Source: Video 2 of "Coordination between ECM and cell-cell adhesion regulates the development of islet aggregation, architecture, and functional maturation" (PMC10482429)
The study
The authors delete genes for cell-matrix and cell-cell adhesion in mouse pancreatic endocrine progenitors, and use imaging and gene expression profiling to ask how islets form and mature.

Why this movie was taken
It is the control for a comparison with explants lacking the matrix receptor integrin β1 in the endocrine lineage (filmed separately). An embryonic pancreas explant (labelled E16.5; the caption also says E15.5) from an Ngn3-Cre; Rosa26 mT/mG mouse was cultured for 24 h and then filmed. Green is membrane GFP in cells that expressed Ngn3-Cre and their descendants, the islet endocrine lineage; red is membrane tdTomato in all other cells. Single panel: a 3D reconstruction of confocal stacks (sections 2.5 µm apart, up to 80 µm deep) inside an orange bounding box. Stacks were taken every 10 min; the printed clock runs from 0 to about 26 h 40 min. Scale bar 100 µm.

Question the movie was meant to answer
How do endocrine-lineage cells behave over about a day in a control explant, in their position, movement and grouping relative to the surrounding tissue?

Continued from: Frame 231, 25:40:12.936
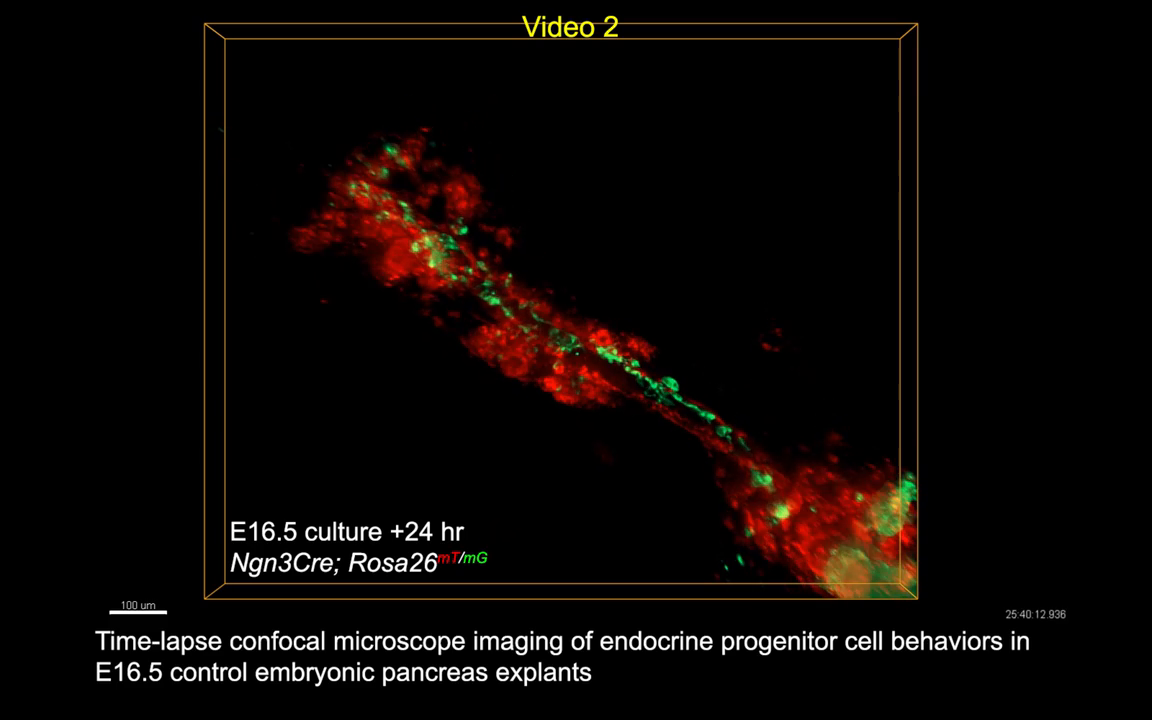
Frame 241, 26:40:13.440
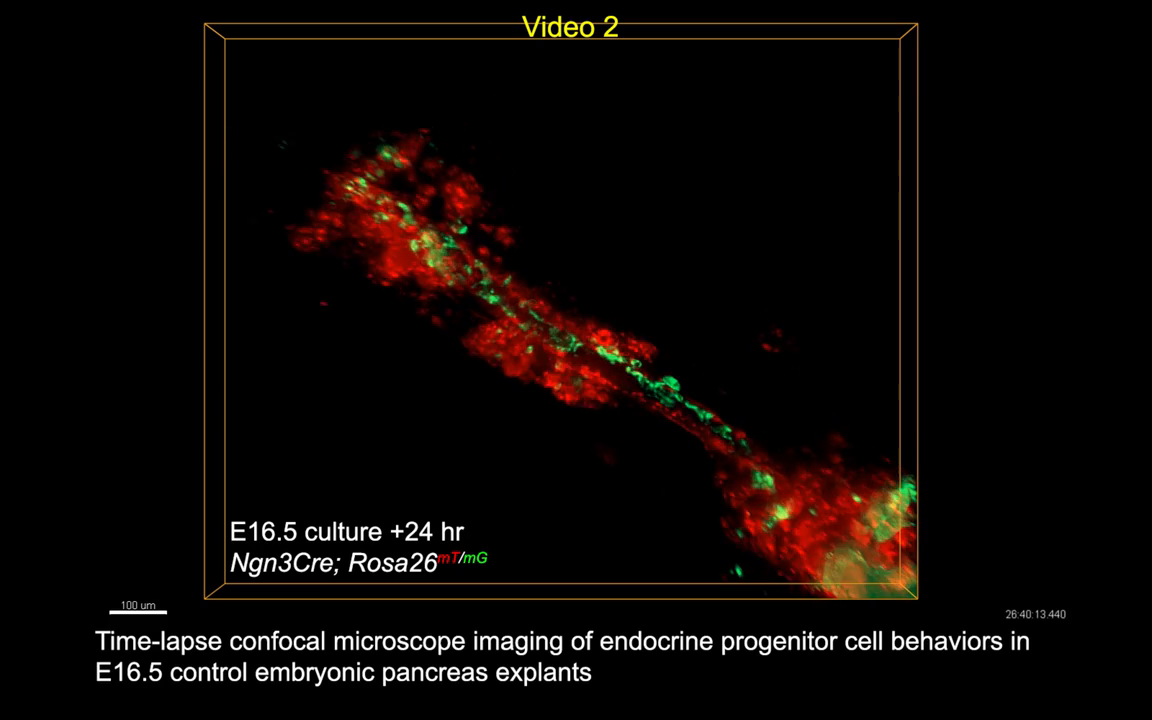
The endocrine cells keep reshaping in place over this last hour, with no clear net travel along the track. On the bridge, the slender line breaks into shorter, thicker profiles, and a ring-like cell near the front becomes drawn out. Cells there are probably shortening or stretching while trading contacts, within a tdTomato cord that barely moves. The flank clump keeps its rounded outline, so some contacts outlast this cycling.

In the large lobe, two compact GFP groups hold position. Deeper in, the elongating GFP-rich mass becomes ragged and loses its smooth outline, while its neighbour stays rounded. Both could be islet-like aggregates, but they overlap with tdTomato tissue and are cut off at the imaged edge, so remodelling cannot be told from rotation or a shift in depth.

Outside the large lobe, the stray GFP cell moves on by nearly 20 µm, much faster than anything on the bridge in this hour, as if freed from the contacts that hold the others.

Overall, the control lineage stays mostly near the axis, mixing local motility with partial, changeable grouping and the departure of a few single cells.

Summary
The islet lineage (GFP-marked descendants of Ngn3-expressing cells) reorganises within a branching epithelium whose tdTomato-labelled lobes are probably acinar. At 0:00 its cells form a broken chain along the tissue axis, probably following a duct. By 6:40 bridge cells have become a more continuous strand, and cells in the large lobe have packed into a knot, which loosens by 10:00. Until about 15:40 bridge cells outpace the tdTomato cord toward the large lobe, probably by crawling; afterwards the cord carries most of their movement. Cells extend, retract and trade contacts throughout; protrusion and changing adhesion probably drive this, but neither is labelled. Cells at the end of the bridge form a compact clump by 13:00, which persists and enlarges; the remaining knot condenses by 22:20. A group beside the bulky upper tdTomato core first shows as a ring by 10:00 and grows in place. Two larger GFP-rich masses emerge at the deep edge of the large lobe. Meanwhile a few single GFP cells leave the tissue, the outer tip swings inward and the explant straightens. Grouping therefore increases locally, but it is partial and changeable.

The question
Control endocrine-lineage cells mostly stay along the tissue axis, move slowly and locally, and gather into small groups and strands, with few entering the peripheral lobes and a few leaving singly. The movie answers this partly. Axial position is clear throughout (0:00 to 26:40), with exceptions outside the large lobe (from about 3:20, and again from 23:00) and beyond the upper lobe (15:40). Grouping is supported by the bridge-end clump (13:00 onward), the upper group (10:00 onward) and the second large-lobe group (22:20, 26:40), but the loosening at 10:00 shows that early contacts can fail. On the bridge, cells moved roughly 20–30 µm per three hours at first, of which the cord accounts for a third to nearly all, depending on place. Depth is collapsed in this view, so single-cell speeds remain uncertain. In the companion mutant film GFP cells also lie along the axis and end in several compact, rounded groups, so axial position may not depend on integrin β1. One explant of each kind cannot show typical behaviour.

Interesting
First, single GFP cells leave the epithelium. A pair moves off the large lobe at up to about 9 µm per hour, another cell follows late in the movie at about 12 µm per hour, and one lies some 85 µm from the upper lobe. In other work, islet cells migrate out into mesenchyme before clustering, and blocking Rac1 impairs this and raises E-cadherin at their contacts (PMC2628879). I am confident that GFP cells lie outside, less so that they are healthy endocrine cells; hormone and cell-death staining would test it, and counting them in mutant explants would ask whether leaving needs integrin β1.

Second, two rounded, hazy GFP-rich masses become distinct at the edge of the large lobe, one by 13:00 to 15:40 and the other by 19:00 to 22:20; the first elongates after 22:20 and is ragged by 26:40. They may be islet-like aggregates that assemble and remodel, but both drift inward from the imaged edge, so some of the gain is tissue coming into view. Confidence is low. Deeper imaging, then staining for hormones and E-cadherin, would test this.

Third, the tdTomato cord on the bridge moves roughly 70–110 µm toward the large lobe, carrying endocrine cells along, while the outer tip moves about 100 µm. The explant does not shorten end to end (about 860 to 920 µm), so it straightens rather than contracts overall. Tissue flow could therefore help bring cells together. I am fairly sure of the movement, unsure of its role; tracking GFP cells against tdTomato neighbours in 3D, with and without myosin inhibition, would separate the two.

